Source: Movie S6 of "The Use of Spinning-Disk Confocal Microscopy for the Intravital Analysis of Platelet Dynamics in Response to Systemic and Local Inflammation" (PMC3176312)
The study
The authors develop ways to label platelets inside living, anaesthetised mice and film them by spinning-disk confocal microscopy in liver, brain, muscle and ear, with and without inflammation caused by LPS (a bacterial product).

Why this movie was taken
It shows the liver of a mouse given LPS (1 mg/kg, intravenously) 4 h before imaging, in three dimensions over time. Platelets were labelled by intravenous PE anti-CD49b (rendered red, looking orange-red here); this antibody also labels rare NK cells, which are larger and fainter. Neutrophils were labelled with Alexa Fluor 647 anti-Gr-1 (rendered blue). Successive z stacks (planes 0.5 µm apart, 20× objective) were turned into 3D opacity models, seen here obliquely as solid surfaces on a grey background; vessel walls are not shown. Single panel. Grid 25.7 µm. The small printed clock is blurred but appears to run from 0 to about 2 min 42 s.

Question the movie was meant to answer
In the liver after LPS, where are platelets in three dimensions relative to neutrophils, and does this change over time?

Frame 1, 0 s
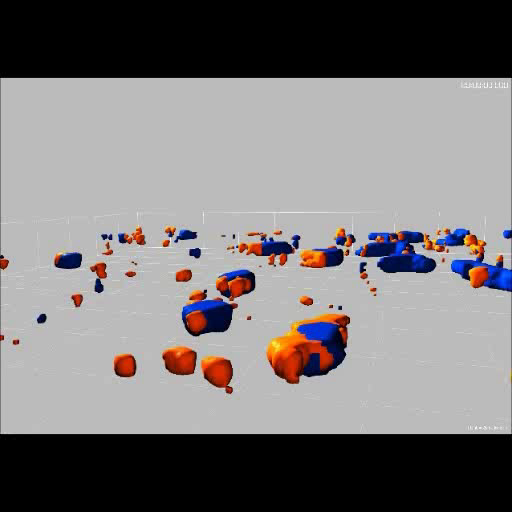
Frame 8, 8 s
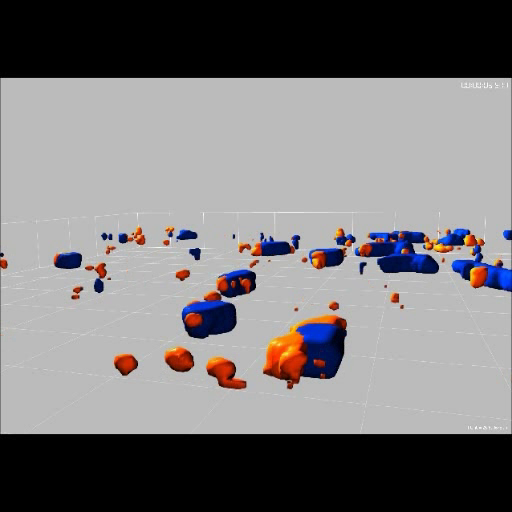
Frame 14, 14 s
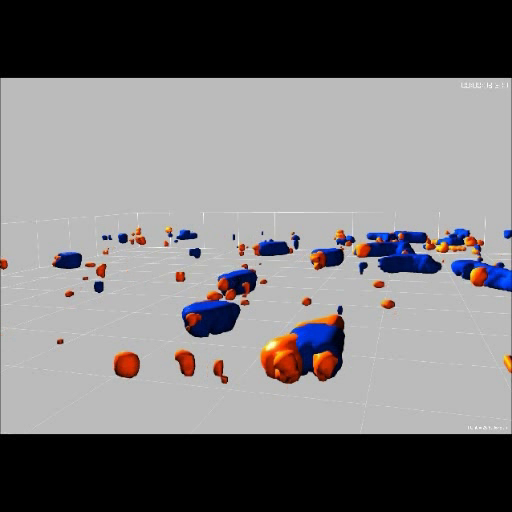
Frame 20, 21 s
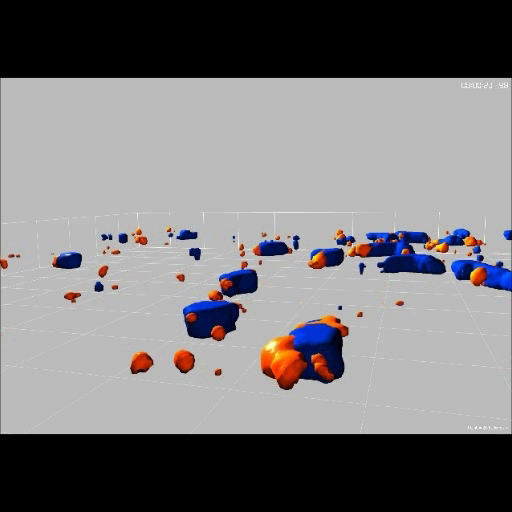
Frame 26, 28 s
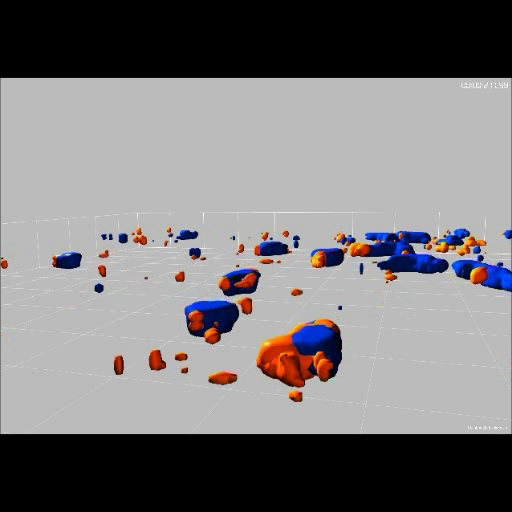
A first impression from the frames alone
A site that held platelets in almost every stack for about 100 s is later occupied by a Gr-1-positive cell. Seen: the outermost of the three separate CD49b bodies at 0 s marks a site where a platelet body or speck appears in most stacks to 101 s (speck near 67-74 s, dumbbell at 80 s, compact body at 87 s, pair at 94 s, speck at 101 s). The site is then empty for about three stacks, and at 127 s a Gr-1-positive body appears there, enlarges to 162 s and shows no platelets. The notes treat the platelet visits and the newcomer mostly separately. Inference: the site may be a sticky patch of endothelium, a Kupffer cell or a vessel narrowing that holds platelets before any neutrophil, the reverse of the usual order after LPS (neutrophil first, then platelets). Alternatives: the cell lies at another depth along the view, or was rising into the stack. Anti-Gr-1 can also bind Ly6C, so a monocyte is possible.

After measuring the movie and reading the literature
White blood cell appears beside a platelet-holding spot
In the liver of a mouse given a bacterial product, one small spot showed platelets in 15 of the first 16 3D snapshots, and about 25 seconds after they were last seen one Gr-1-labelled cell appeared next to it and grew over it, but this single event seen from one angle cannot show that the platelets drew the cell there.

What the claim most needs cannot be done here: positions in depth from the raw stacks, vessel and Kupffer labels, and many true arrests. The tests that could be run went mostly against a special link.

After LPS, neutrophils settle in liver sinusoids and platelets gather on them. The first reader noticed an apparent reversal: a place that held platelets for about 100 s, later occupied by a Gr-1+ cell.

The platelet half is real. The movie holds 25 stacks about 6.6 s apart. Within the newcomer's final outline box, platelets occurred in 15 of the first 16 stacks and none after 101 s. Their shape kept changing, so they were probably caught and lost repeatedly (inference).

The newcomer is real too, and is the only isolated lasting new Gr-1 body in the movie (1 of 1). But it appears at 127 s to the left of the platelet site: only 2 of 19 earlier stacks touched its first footprint, 5% of its area. It then enlarges with top and left edges fixed until 40% of its outline covers former platelet pixels.

How surprising is that? With the final outline, 6.6% of cell-free positions overall and 17.7% in nearby rows were visited as often; with the first footprint the site is below average.

Depth is unknown. The cell would be 11 µm wide on the floor of the box and 5 µm at its ceiling, so a low position is likelier (inference), but the platelets have no such constraint. Crawling, spreading or rising into the stack all fit. A general brightness gain does not: blue elsewhere fell as the newcomer grew, and far landmarks stayed put. Small shifts of the two nearest neutrophils leave some local drift possible.

Five other liver movies gave 0 clear repeats. Of 15 patches that turned blue, 13 were visited by platelets less than their controls' mean; the test is biased that way, and the patches viewed were mainly resident cells changing shape.

The authors raise this order and say they rarely see it; they also show platelets on Kupffer cells and bare sinusoid. Platelets before leukocytes is reported in septic rat liver and reviewed for infected liver. What remains is one undescribed example.

I favour coincidence near a common kind of platelet-retaining place (about 65%), then a shared trap (15%), platelet help (12%) and display or focus (8%).

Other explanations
1. Platelets or what holds them helped the cell stop (the reader's idea), about 12%. For: order, persistent site, growth toward it. Against: starts beside it (2 of 19 earlier stacks overlap), no platelet at arrival or on it after, 0 clear repeats, authors call this order rare.
2. Shared trap (same Kupffer cell, narrowing or slow sinusoid) holding both independently, about 15%. For: most bound platelets are on Kupffer cells. Against: no Kupffer or vessel label; untested.
3. Display or focus: threshold crossing or z drift reveals a cell already there, about 8%, and it may contribute to the others. For: first seen as a body plus two specks; fixed top edge; bleaching compensation was applied; near bodies shift slightly: nearest neutrophil's blue centre 345 to 353 to 357 px, second neutrophil 315 to 320 px late. Against: blue area apart from the newcomer falls from 6660 (stack 18) to 5816 px (stack 24), the opposite of a general gain; three far landmarks move no more than 1 px between stacks 13-18 and 19-24; no other isolated body appears.
Monocyte rather than neutrophil stays open: anti-Gr-1 can bind Ly6C (established knowledge).

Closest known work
Nearest: PMC1550823 (passages opened), rat sepsis by cecal ligation and puncture: hepatic platelet adherence comes early and leukocyte interaction follows with a delay, so platelets probably help initiate it. Same order; differs in species, model and scale (population over hours, not one site over seconds).
PMC3176312 (source, passages and figures opened): names the platelet-first order as rarely seen in this model; does not describe this event.
PMC6255980 (review, passages opened): platelets touch-and-go on Kupffer cells, binding becomes permanent after pathogen capture and may initiate neutrophil recruitment. Same idea, infection rather than LPS alone. It cites Wong 2013 (PMC4972575), which could not be opened, so is unverified here.
Left as new: only one second-scale example in which the platelets have left before the cell comes, with causation unshown.

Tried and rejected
Exact same-place occupancy: came out against the finding (5% overlap at first appearance). Global gain or threshold rise as the whole cause: rejected, blue elsewhere falls. My earlier draft said the total blue gain about equals the newcomer; that was wrong: the newcomer adds 1355 px while the rest loses about 840 px from stack 18. Whole-field drift: far landmarks steady, but small shifts of the two nearest neutrophils leave a local z or lateral drift possible. Arrival search in other movies: mostly shape changes of resident cells, biased controls. Depth from the single view: bounds only. Not possible here: raw x, y, z positions; endothelial, F4/80 and Ly6G labels; a test over many true arrests.

